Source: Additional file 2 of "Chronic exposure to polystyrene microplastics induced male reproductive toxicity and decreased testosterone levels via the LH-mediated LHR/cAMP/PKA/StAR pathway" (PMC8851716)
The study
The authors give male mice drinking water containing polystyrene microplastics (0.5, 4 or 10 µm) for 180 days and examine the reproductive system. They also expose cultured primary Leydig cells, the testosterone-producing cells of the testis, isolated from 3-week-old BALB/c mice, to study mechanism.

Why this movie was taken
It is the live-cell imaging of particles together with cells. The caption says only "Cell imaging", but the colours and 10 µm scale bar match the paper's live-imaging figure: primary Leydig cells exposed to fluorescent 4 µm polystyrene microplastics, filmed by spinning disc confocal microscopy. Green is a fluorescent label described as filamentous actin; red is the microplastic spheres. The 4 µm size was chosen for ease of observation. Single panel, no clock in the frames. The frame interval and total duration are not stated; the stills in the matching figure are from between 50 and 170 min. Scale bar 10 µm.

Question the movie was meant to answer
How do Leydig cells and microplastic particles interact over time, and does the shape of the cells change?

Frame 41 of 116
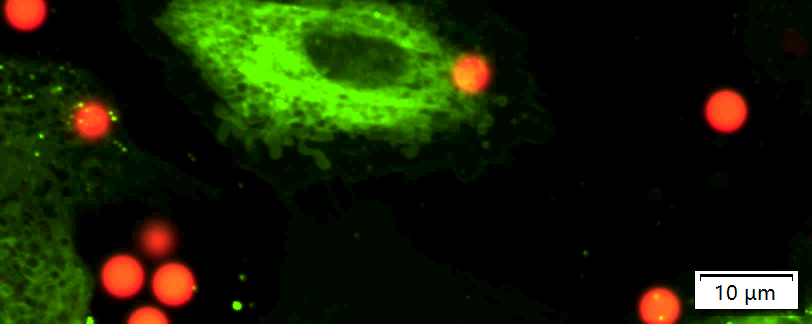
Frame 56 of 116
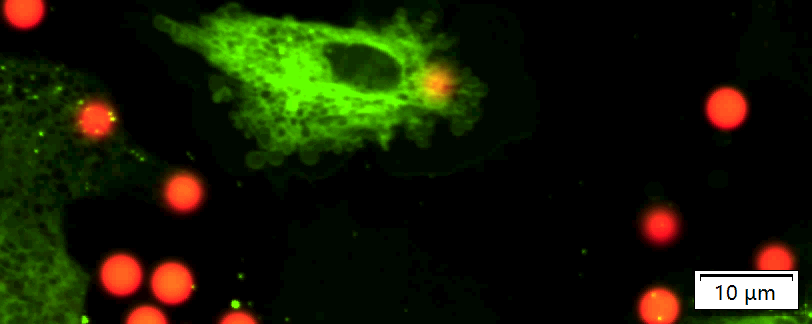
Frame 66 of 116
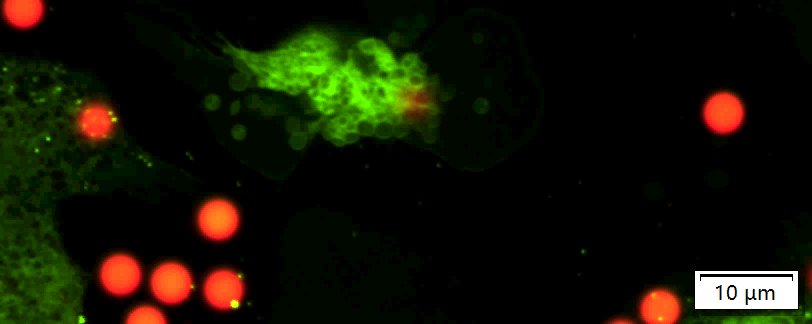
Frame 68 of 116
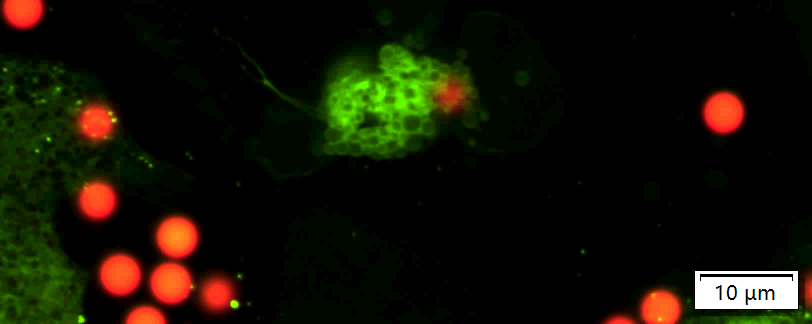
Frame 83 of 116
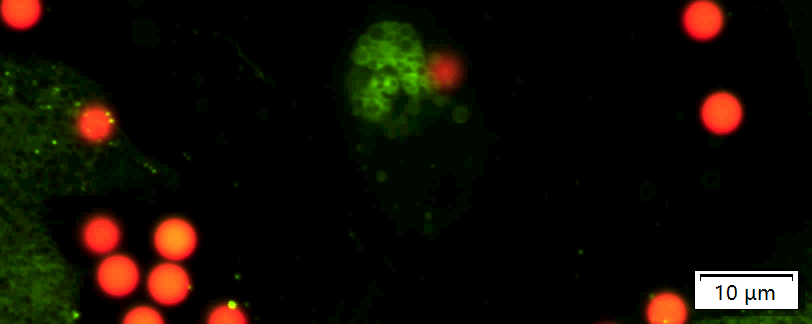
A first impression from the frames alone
The labelled body collapses inside a faint outer envelope that stays behind and balloons, with pale discs lying within it. Seen: the labelled body draws in while a very faint outline stays out, becomes smooth and bows outward (clear at 60-66). The lobes on the body and the pale 1-2 µm discs at 66-79 lie within or over this outline, not scattered beyond it. Inference: the notes read the lobes as plasma-membrane blebs and the surround as attached blisters. The nesting allows another reading, in which the faint outline is the real plasma membrane, swollen with fluid, and the lobes and discs are vesiculated endomembrane or cytoplasm inside it. That would be internal collapse in an oedematous cell rather than ordinary cortical blebbing. Blebs lying above a blister would look the same in one plane.

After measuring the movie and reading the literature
Dying cell's insides collapse within its outer membrane
In one Leydig cell touching a plastic bead, the labelled interior shrinks and small pale balls appear and shift within a very faint outline that stays where the cell's edge was, becomes smooth and bag-like, and later fades.

First, what cannot be tested: this is one collapsing cell in one focal plane, with no second movie, no membrane or organelle marker, no leak dye and no bead-free control. Cause, fluid filling and death pathway therefore stay open.

What is seen is clear. The bright reticulated body draws in from about frame 43, but the dim margin does not follow. Body area falls from 360 to 115 µm² between frames 44 and 68, while the dim surround falls only from 398 to 340. The right outer edge stays near 57-59 µm while the body edge retreats about 6 µm, and it is continuous with the earlier lamella margin. The margin turns from ragged to mostly smooth at 58-64. A brighter rim is present at 61-63, 65 and 66 but not at 47, 53 or 64. Ballooning is a change of shape more than of size on this flank; a new sac does appear below at 81-85.

The harder question is whether the pale 1-2 µm discs are inside. My first count, 466 of 470, used a mask that a control showed could swallow discs lying outside (43 of 90). A strict test erases each disc and demands full enclosure. It accepts 188 of 302 real sightings, 0 of 90 artificial discs outside, and 48 of 88 inside. The real yield therefore matches discs that are inside, though 114 sightings are individually unresolved. Discs at 81-90 also follow the sac to its new position. They change position or are replaced between frames (34 of 224 have a near neighbour).

The figure's panel label says 'Dio', although the caption says actin. DiO is a membrane dye, so a bright interior and faint surface are natural. I conclude that the faint outline is probably the plasma membrane and that the interior collapses and vesiculates within it. The chief rival is blebs projected over a lamella, which a 2D enclosure test cannot fully exclude, above all before frame 66.

Late fading may be bleaching, as the neighbour dims too. That neighbour touches a bead and survives.

The paper says only that cells 'became curled up', and its Methods give no dye or imaging detail. The outline is visible, unremarked, in Fig. 5C-E. Vesiculated organelles with ballooned membrane and organelles retained in a leaky membrane are already known. What remains new is the setting and a corrected reading of this movie.

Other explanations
1. Plasma-membrane blebs above a lamella or blister: about 15% as the whole account. For: a one-plane projection of enclosed vesicles and overlying blebs looks alike; the enclosure test is in 2D. Against: discs lying free of the body stay within the sac outline and follow it when it moves below the cell.
2. Outline of another cell: about 3%. For: a separate faint sheet lies below (y>230). Against: it has its own border and recedes separately, while the sac moves with the dying cell.
3. Membrane residue on glass: about 5% for the sacs. For: a fibre and patches remain at upper left. Against: rounding, a rim in five measured frames, a new lower lobe.
4. Focus, scaling or bleaching creating the outline: rejected. But late fading after about frame 90 may be bleaching or focus, since the neighbour dims 47 → 20.
5. Cause (bead, light, dye, spontaneous death): cannot be separated. One dying cell touches a bead; a neighbour touching a bead survives, though its thresholded area also falls 387 → 297 µm² with dimming.

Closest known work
Nearest, PMC11633230 (passages opened): BteA in HeLa cells. Same: ER and mitochondria fragment and vesiculate with balloon-like non-retracting plasma-membrane blebs in lytic death. Differs: trigger, cell, specific markers; passages read do not describe fragments inside a persisting old cell outline.
PMC10611922 (passages opened): pyroptotic macrophages retain organelles inside a permeable plasma membrane. Same: organelles kept in a surviving envelope. Differs: trigger and cell, no collapse within a lamella outline described.
PMC12779560 (abstract passage only): ballooning when membrane rupture is defective in necroptosis.
PMC5752838 (passages opened): review of plasma membranes in programmed death.
Titles/openings only, not opened: PMC8293990 (astrocyte pyroptotic swelling), PMC4480731 (nuclear bubbling death), PMC11359750 (polystyrene microplastics and apoptosis in TM3 Leydig cells).
Left as new: only the setting (a primary Leydig cell with a 4 µm bead) and the reading of this movie.

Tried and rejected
A first detector with low threshold marked many one-step compression patches, fibre points and substrate spots as outside discs. The filled-mask count 466/470 is demoted: it absorbed 43/90 artificial outside discs. In late frames 91-116 it gave only 36/45 inside, as the outline fades. Unfilled angular coverage, frames 66-91: 112/174 at ≥0.9, 49 at 0.5-0.9, 13 below 0.5; the fixed-spot control in 44-65 failed to separate (2 of 2 fully covered, but those lay in the footprint) and separated in 66-91 (15/16 below 0.5). Time-shift: earlier, larger footprints contain the 66-80 discs in 96-100%, so only later or moved footprints discriminate. Rim measured by maxima replaced by means. Free beads as an exclusion control failed through misdetection. Disc tracking and integrated intensity not used.

